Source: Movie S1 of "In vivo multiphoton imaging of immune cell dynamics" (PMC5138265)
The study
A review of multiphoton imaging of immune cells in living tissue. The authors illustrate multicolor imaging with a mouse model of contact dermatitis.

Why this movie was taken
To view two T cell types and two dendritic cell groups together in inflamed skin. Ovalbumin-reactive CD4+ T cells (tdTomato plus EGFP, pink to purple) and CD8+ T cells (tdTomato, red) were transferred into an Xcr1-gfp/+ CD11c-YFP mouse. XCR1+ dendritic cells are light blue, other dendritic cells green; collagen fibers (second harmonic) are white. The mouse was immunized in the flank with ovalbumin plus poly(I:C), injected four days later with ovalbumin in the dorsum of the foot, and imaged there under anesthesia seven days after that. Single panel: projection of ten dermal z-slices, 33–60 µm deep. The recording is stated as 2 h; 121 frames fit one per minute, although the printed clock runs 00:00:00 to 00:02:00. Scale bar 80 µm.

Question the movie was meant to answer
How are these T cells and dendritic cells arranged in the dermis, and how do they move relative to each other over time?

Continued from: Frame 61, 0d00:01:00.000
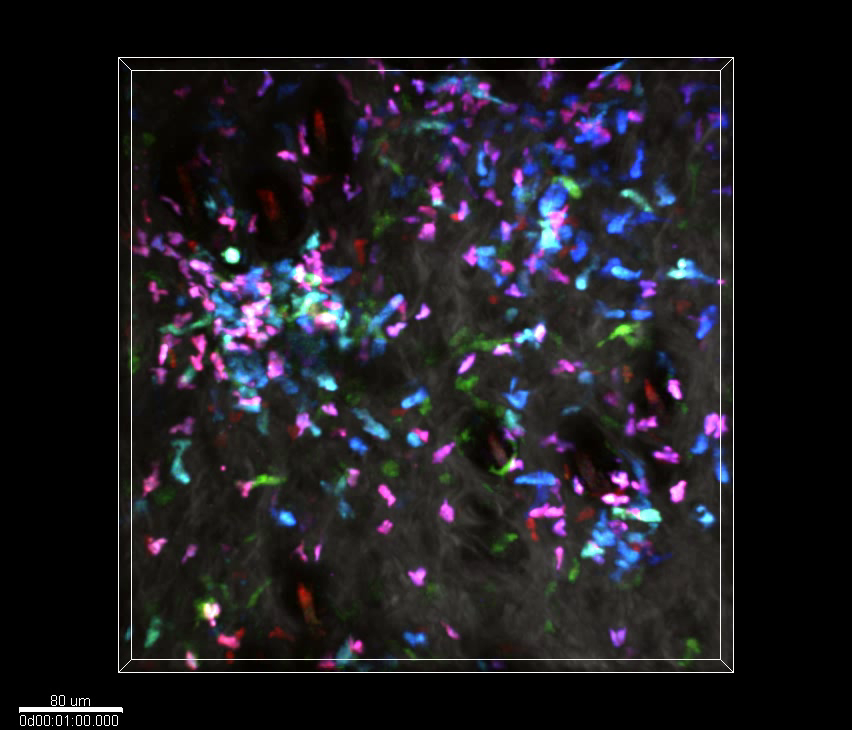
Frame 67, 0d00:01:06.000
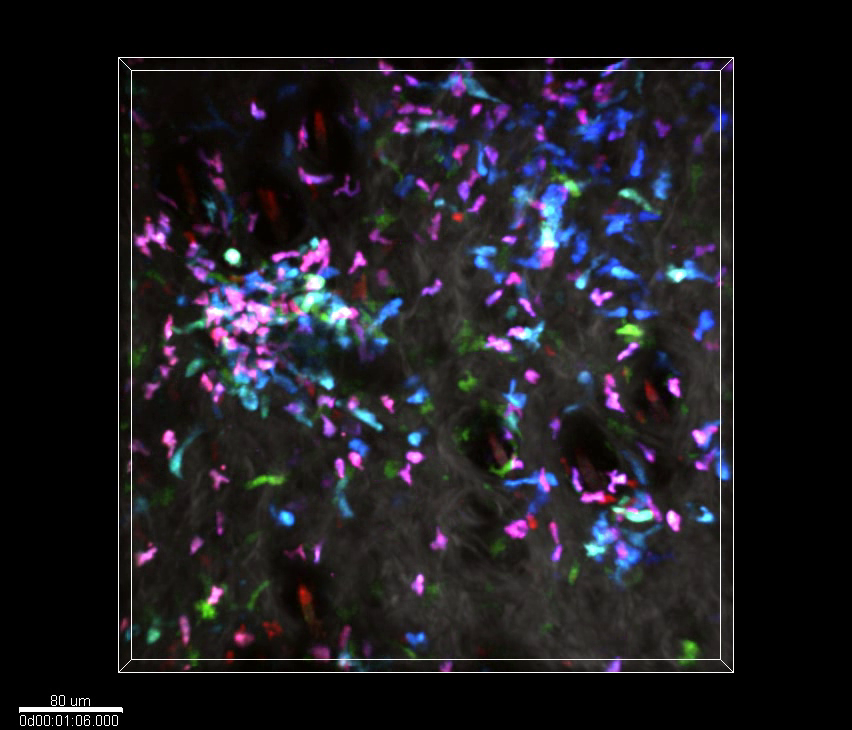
CD4+ T cells are completing scans that began earlier, so some contacts with XCR1-negative dendritic cells resolve within minutes. The cell that traversed the elongated XCR1-negative dendritic cell slides off its end and finishes in collagen, roughly 20–25 µm from where it began the interval. Near the lower-left follicle, another remains overlapping its XCR1-negative partner for most of the interval, then is seen just beyond it.

Other CD4+ cells are parked. One has sat against the crescent-shaped XCR1-negative cell lining a follicle since about minute 36, shifting only a few micrometres, and single CD4+ cells beside the two neighbouring follicles have barely moved for over ten minutes. Antigen, adhesion or local chemokine could hold them. In other mouse skin, CD4+ cells are confined around follicles but keep moving (PMC4866325), so such stillness is unusual.

A CD4+ cell reaches the XCR1+ dendritic cell below the large aggregate and crawls along its flank as that cell becomes thin and tapered. In the compact cluster, the bright XCR1+ edge cell, in place for most of the first hour, has crept about 15 µm inward since minute 54, so dendritic cells can relocate too.

A CD8+ cell drifts about 25 µm along the aggregate's outer margin, then slows and dims, perhaps crawling out of depth.

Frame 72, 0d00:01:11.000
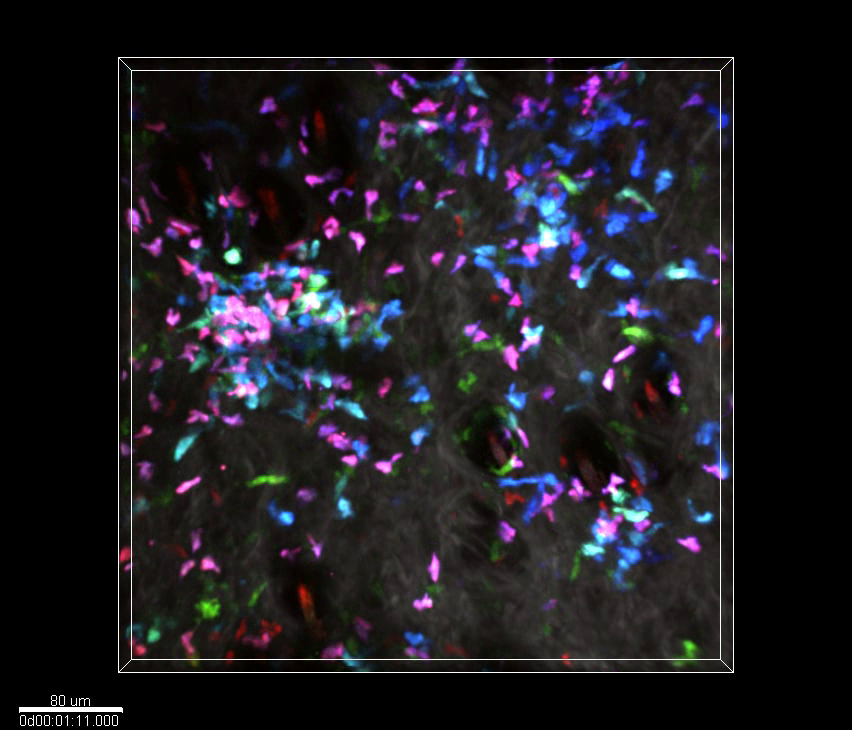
CD4+ T cells are condensing in the core of the large aggregate while others leave its edge, so residence and exit continue side by side. Over the last two steps, previously distinguishable CD4+ cells pack into a rounded mass among the XCR1+ cells. Shared chemokine, adhesion or antigen could draw them together, but so could stacking in projection, and a crowd this new may not last. At the follicle-facing edge, CD4+ cells stretch away into collagen, one by roughly 20–25 µm, exposing XCR1+ cells that stay behind.

Below the aggregate, the CD4+ cell flanking the tapered XCR1+ cell appears to leave toward the lower rim. The XCR1+ cell then becomes shorter and broader, so its tapering was reversible.

In collagen with few dendritic cells, two CD4+ cells crawl the same way, one closing on the other, perhaps along a shared fibre path. In the compact cluster, the follicle-facing CD4+ band breaks up as CD4+ signal shifts over XCR1+ cells.

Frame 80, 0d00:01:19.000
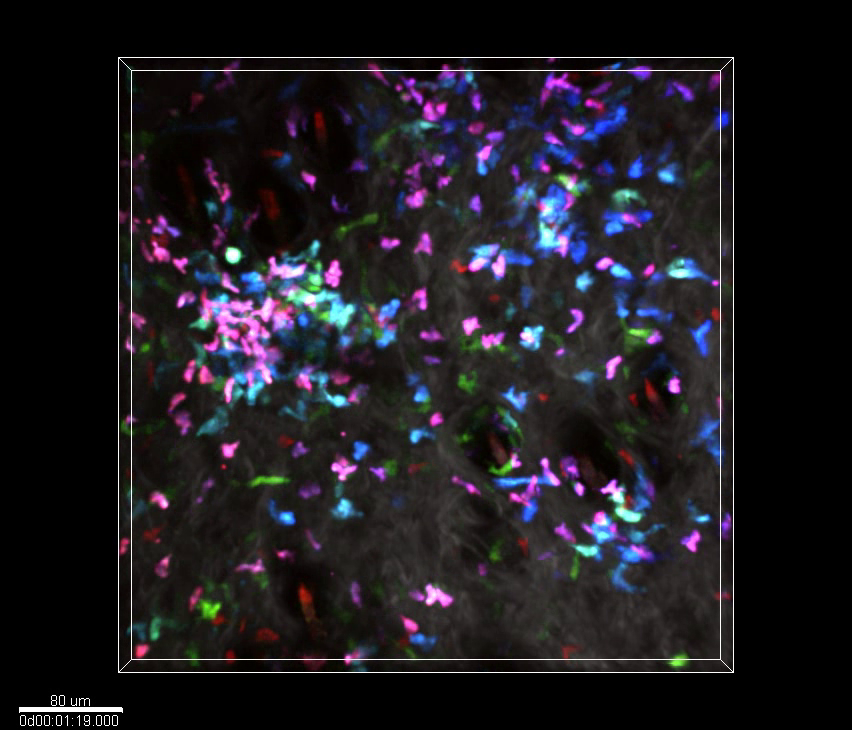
The dense CD4+ mass in the large aggregate's core loosens but does not empty. Within about four steps the rounded mass breaks up and the core's CD4+ area dips by about a quarter, then returns to its former level as a looser, branching crowd reaching both rims. One CD4+ cell leaves the lower rim and crawls about 25 µm into collagen, while many remain. The tight packing was therefore brief but the crowding is not, which argues against collective arrest and for retention of mobile cells, though individual long contacts could be hidden in projection.

A tapered XCR1+ cell below the aggregate elongates and shifts roughly 25 µm toward it over eight steps, about 3 µm/min. Chemokine could attract it, but one path cannot establish that.

The CD8+ cell parked at the edge of the looser field since about minute 36 starts moving, and travels some 37 µm in about seven steps to the flank of an XCR1+ group. It was therefore alive and able to crawl during its half-hour stop. Another CD8+ cell, beside the branched XCR1+ cell near the compact cluster, crawls some 35 µm away, consistent with transient sampling. In dendritic cell-poor collagen, the two converging CD4+ cells meet and stay together for several steps.

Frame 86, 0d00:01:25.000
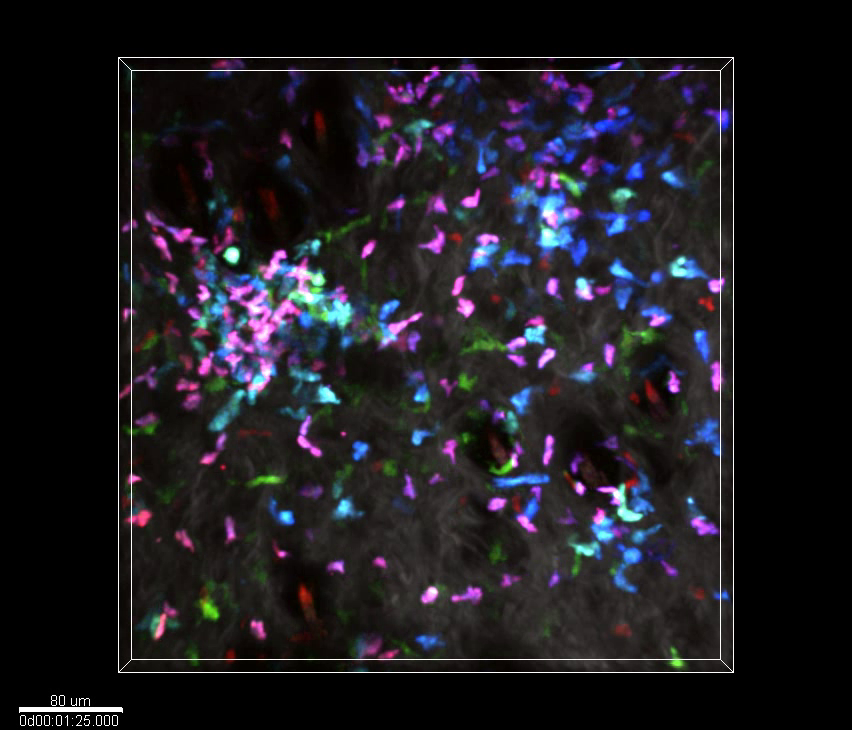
CD4+ T cells carry their sampling across dendritic cell types. In the collagen between the two upper aggregates, one appears to leave an XCR1-negative dendritic cell and reach a neighbouring XCR1+ cell about 30 µm away in six steps, though other CD4+ cells nearby blur its identity. At the large aggregate's outer margin, another CD4+ cell closes on an XCR1+ group and stretches along it, probably extending its front during a new contact.

T cell subsets also meet briefly: a CD4+ cell slides off an XCR1+ group until it overlaps a CD8+ cell at its edge, then they separate after a few frames in opposite directions. Shared antigen-presenting cells could bring them together, but a chance crossing is equally possible.

In dendritic cell-poor collagen, the associated CD4+ pair separates by about 30 µm as one crawls off, so that association was temporary. Within the large aggregate, CD4+ cells remain numerous but spread further into separate bodies, again arguing against collective arrest.

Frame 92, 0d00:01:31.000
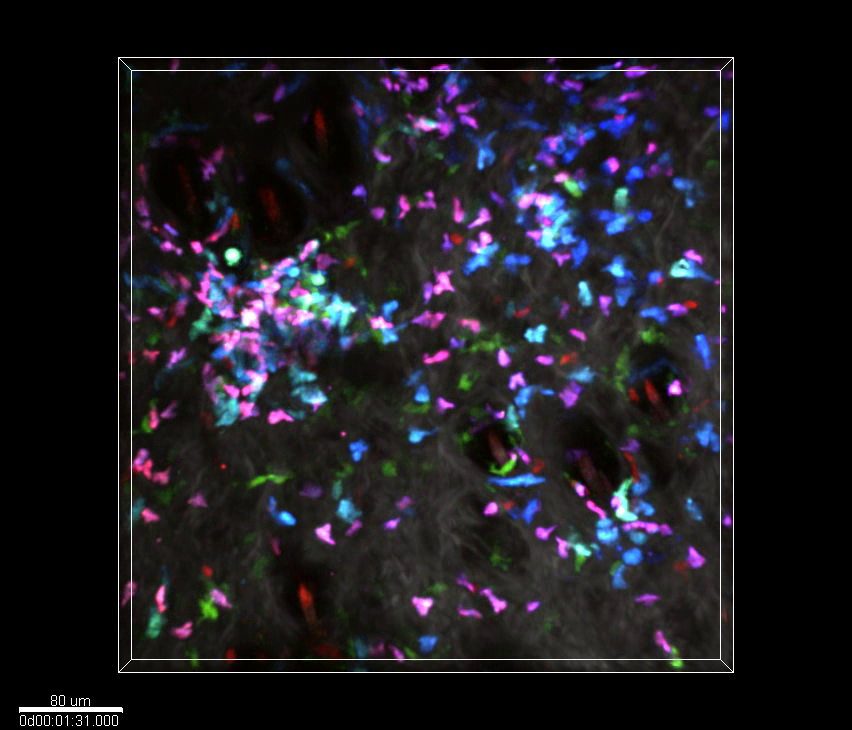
CD4+ T cells gather briefly around another T cell as well as around dendritic cells. Between the two upper aggregates, several CD4+ cells draw into a chain beside a nearly stationary CD8+ cell within about two to three steps, then spread apart, leaving the CD8+ cell in place. A shared chemokine cue or fibre path could align them, as could chance. The CD8+ cell's pause has no obvious dendritic cell overlap, so it may not reflect antigen recognition.

In collagen nearby, two CD4+ cells merge in projection for about two steps and separate, another short encounter.

Exchange at the large aggregate continues. At its outer tip, a strongly tdTomato-positive T cell, probably CD4+, emerges beside the XCR1+ pair, stretches, then slows about 20 µm away. On the lower rim, CD4+ signal builds up over the tapered XCR1+ cell, which shortens again, while another CD4+ cell appears to approach from below. Arrivals thus balance departures without visible dispersal of the population.

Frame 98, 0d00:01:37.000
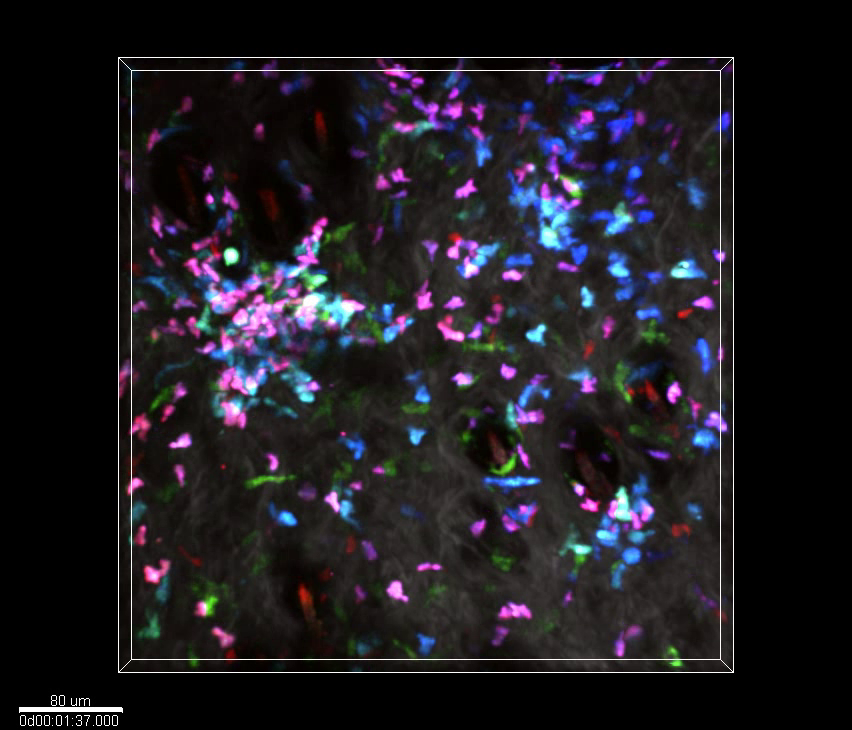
CD4+ T cells are being exchanged on dendritic cells at the outer tip of the large aggregate. One leaves the XCR1+ pair there and moves about 25 µm inward over six steps, reaching the bright XCR1+ core. Meanwhile, another from the collagen stretches toward the same pair and overlaps it by the end. Turnover at one site thus keeps it occupied without individual arrest. On the lower rim, CD4+ signal now covers much of the XCR1+ cell.

Between the upper aggregates, a CD4+ cell crawls roughly 35 µm, passes the paused CD8+ cell and joins other CD4+ cells at the adjacent XCR1+ group. The CD8+ cell hardly moves; it is probably the one that left its half-hour stop nearby around minute 71, so it alternates long pauses with short walks. In other tissues, XCR1+ dendritic cells can relay CD4+ help to CD8+ cells, including outside lymphoid organs (PMC10858872, in liver); this arrangement would allow that, but proximity in projection cannot show it.

In the compact cluster, CD4+ cells close around the process-bearing XCR1+ cell, while near the bottom another appears to leave an XCR1-negative cell and crawl about 35 µm away.

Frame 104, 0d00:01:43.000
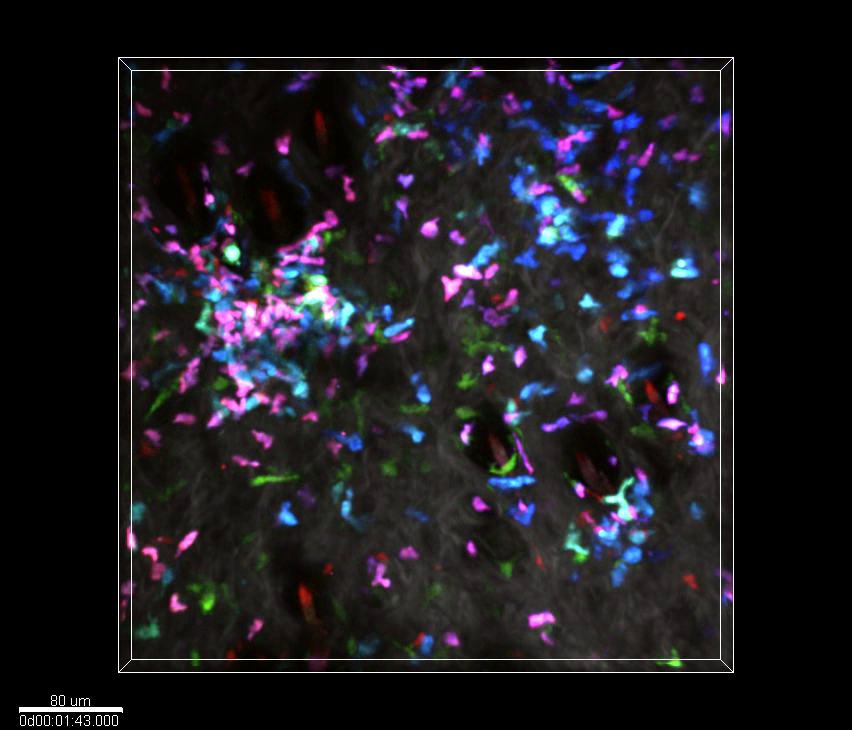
CD4+ T cells keep swapping dendritic cell partners, and the compact cluster now holds fewer of them. CD4+ signal that had closed around its process-bearing XCR1+ cell clears, exposing a Y-shaped cell. This cell stays in place while its branches become more distinct, either by extension or by uncovering. Retention there therefore looks weaker than earlier notes suggested, although cells could also have left the imaged depth.

At the large aggregate's outer tip, a CD4+ cell crosses about 20–25 µm of collagen in roughly three steps, then slows and slides along the rod-shaped XCR1+ cell, as expected when crawling gives way to surface scanning. Farther into the collagen, a CD4+ pair separates, one cell moving roughly 30 µm to a dendritic cell and the other toward the follicles.

Another CD4+ cell travels about 30 µm to the XCR1+ group between the aggregates. The paused CD8+ cell there becomes indistinct beneath CD4+ signal, so a sustained three-cell association remains unproven.

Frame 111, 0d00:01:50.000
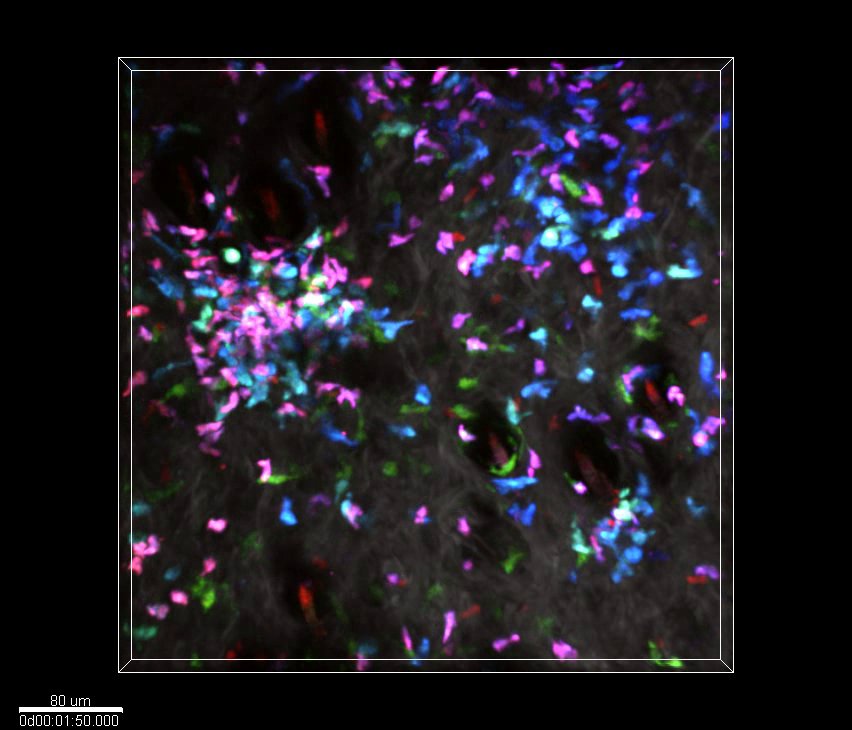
CD4+ T cells keep up their serial sampling, and one CD8+ cell now receives successive CD4+ visitors. Beside the XCR1+ group between the upper aggregates, a CD4+ cell stretches to a nearly stationary CD8+ cell early on, then crawls roughly 25 µm away; another CD4+ cell, apparently from the XCR1+ group, takes its place. Shared attraction to the dendritic cells could explain this, but projection proves neither contact nor help.

At the large aggregate's outer tip, the CD4+ cell flanking the rod-shaped XCR1+ cell disappears from its side. The XCR1+ cell stays and draws out a pointed process into the collagen, probably probing, so such extension does not require a persisting T cell partner. CD4+ cells also leave the lower rim while others bunch at the follicle-facing side. Below, a CD4+ cell moves about 20–25 µm onto the elongated XCR1-negative dendritic cell crossed earlier, so one dendritic cell can be scanned repeatedly.

In the compact cluster, the Y-shaped XCR1+ cell loses its distinct branches, suggesting reversible retraction.

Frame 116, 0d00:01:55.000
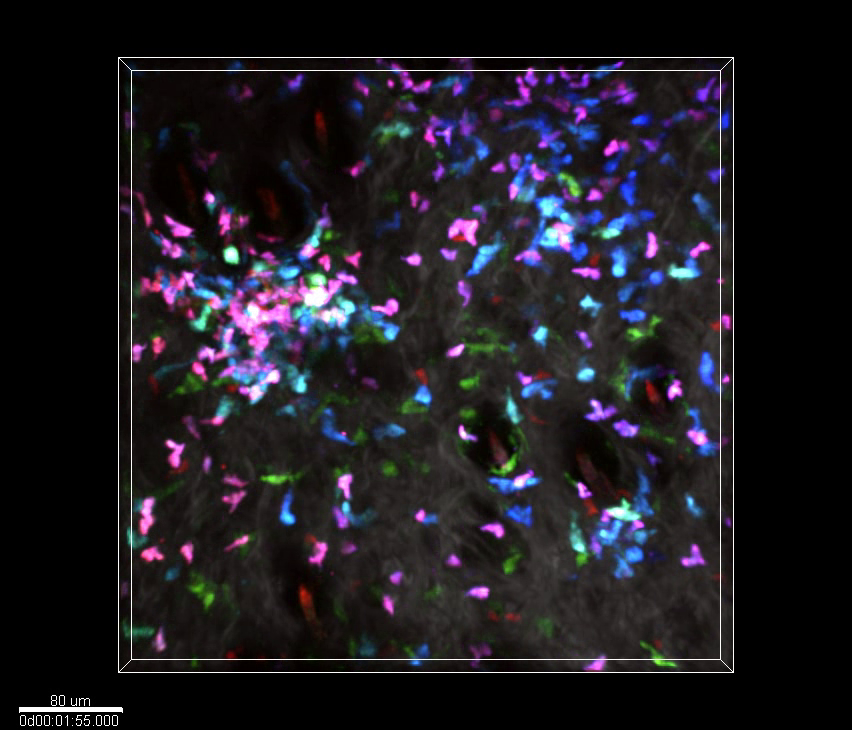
CD8+ T cells also engage the dendritic cell type specialised in cross-presentation, at least briefly. In collagen below the large aggregate, CD8+ signal appears beside a stationary XCR1+ dendritic cell, passes to its opposite flank within about three steps and is still there at the end. Antigen scanning would explain this, but projection cannot prove contact.

Between the upper aggregates, CD4+ cells gather around the paused CD8+ cell and partly cover it, while the neighbouring XCR1+ cell becomes more exposed. They therefore now congregate beside that dendritic cell rather than on it, which weakens the case for a three-cell help complex, though local chemokine could still attract them.

CD4+ sampling otherwise continues. One slides off the elongated XCR1-negative dendritic cell and ends about 30 µm away. The large aggregate's lower rim empties further, losing more than half of its CD4+ signal in five steps, so even there occupancy can change within minutes. At the aggregate's outer tip, the XCR1+ process retracts as a CD4+ cell crawls toward it, so such probes last only minutes.

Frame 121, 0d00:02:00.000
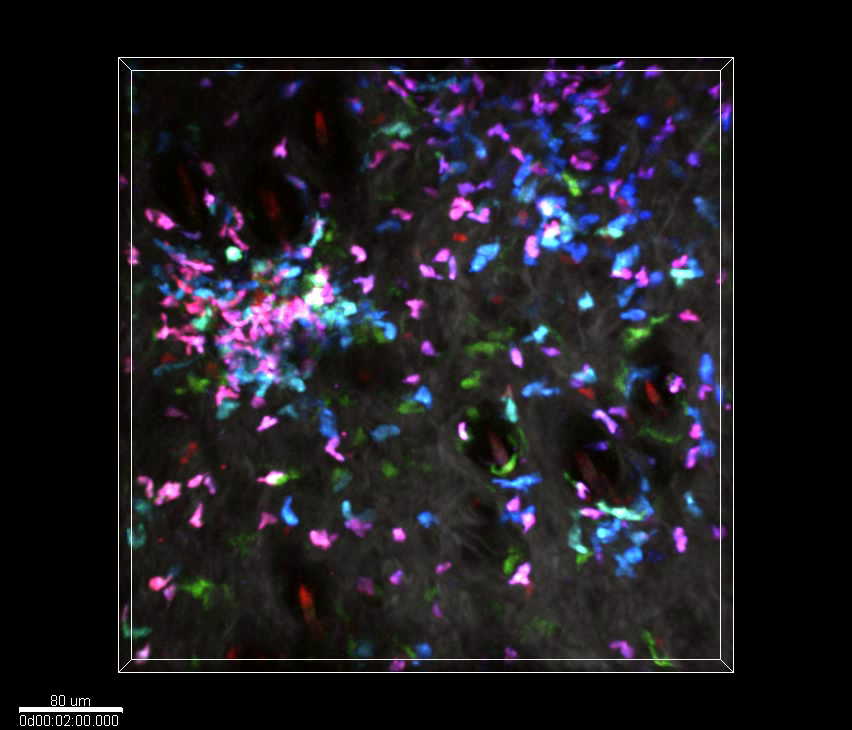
CD4+ T cells are still scanning dendritic cells serially as the recording ends, and the brief CD8+ visit noted last has ended too. In collagen below the large aggregate, the CD8+ cell leaves the stationary XCR1+ cell, crawling roughly 40 µm in five steps before dimming, probably leaving the imaged depth. A CD4+ cell crosses its path and reaches that XCR1+ cell's side.

Farther below, a CD4+ cell moves about 30 µm from one XCR1+ cell to another. Another CD4+ cell reaches the repeatedly visited XCR1-negative dendritic cell and overlaps its end.

CD4+ cells uncover the paused CD8+ cell between the upper aggregates, which remains nearly in place without obvious dendritic cell overlap. Its stop outlasts these visitors, further weakening a stable help complex.

The large aggregate ends with about twice its starting CD4+ area, and its lower rim begins to refill. Overall, T cells move through a slower, slowly reshaping dendritic cell network, but not all of them: two CD4+ cells beside follicles have held their places for more than an hour. Antigen recognition, and long contacts hidden in crowds, remain unresolved.

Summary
In inflamed dermis, primed CD4+ T cells crawl through collagen and scan dendritic cells serially, while most dendritic cells move little and work their processes. Clock seconds are read here as minutes. At 0 min, T cells and XCR1+ dendritic cells already crowd into a large aggregate, a looser field and a compact follicle-side cluster. By 16–29 min, CD4+ cells arrive at, cross and leave both dendritic cell groups, often covering 25–30 µm in six steps. The CD4+ population also redistributes: its area in the large aggregate roughly doubles, rising mostly from about 30 to 55 min and again after 95 min, while the looser field loses about a third between 29 and 60 min and the compact cluster thins between 60 and 103 min. The field's total hardly changes. Dense packing in the aggregate's core at 71–73 min soon loosens, but the core stays full. The XCR1+ network is slow rather than fixed: the aggregate's lower lobe thins by more than half as the band above it fills, and the compact cluster's bright edge cell creeps about 25–30 µm inward between 54 and 90 min. Chemokine, adhesion or antigen could retain T cells, but none was measured.

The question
The movie answers this partly. It shows the arrangement well: XCR1+ dendritic cells and CD4+ T cells cluster together beside follicles and in a looser field, XCR1-negative dendritic cells are sparser and partly line follicles, and CD8+ cells are few (0, 60 and 120 min). It also shows relative movement: most CD4+ cells exchange among slower dendritic cells, as at 16, 29, 60–66 and 110 min, but a few are parked beside follicles. CD8+ cells vary, with patrols (36–43 min), a brief visit to an XCR1+ cell (111–120 min) and half-hour pauses. The 27 µm projection cannot prove contact, crowding hides long interactions, and cells leaving the imaged depth break tracks. Antigen recognition is not shown.

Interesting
1. CD4+ cells double in the large aggregate but fall by well over half in the compact cluster (first hour versus 103–120 min). Retention cues may rise and fall locally; in other mouse skin, follicle clusters exchange cells and depend on CCL5 (PMC4866325). The divergence is clear, its cause is not, and loss in depth is possible. Deeper stacks with 3D tracking, then blocking CCL5 or MHC class II, would test this.

2. Three CD4+ cells stay almost still beside neighbouring follicles: one against a crescent-shaped XCR1-negative cell from about 36 to 86 min, two others from about 48 and 54 min to the end. The XCR1-negative cell itself never leaves and could be a follicle-resident sentinel, perhaps a Langerhans cell. The stillness is clear; antigen arrest, adhesion or poor health could cause it. Calcium or NFAT reporters, a viability marker, and langerin and MHC class II staining would separate these.

3. What is probably one CD8+ cell pauses from about 37 to 70 min, walks some 37 µm to an XCR1+ group, then pauses again from about 84 to 120 min, receiving CD4+ visitors. Since it can crawl between stops, it is unlikely to be dying, and an unlabelled partner or adhesion may hold it. The pauses are clear, the cell's identity across the walk probable, though CD4+ cells hid it briefly. Calcium reporters and labelling of vessels and macrophages could distinguish these.

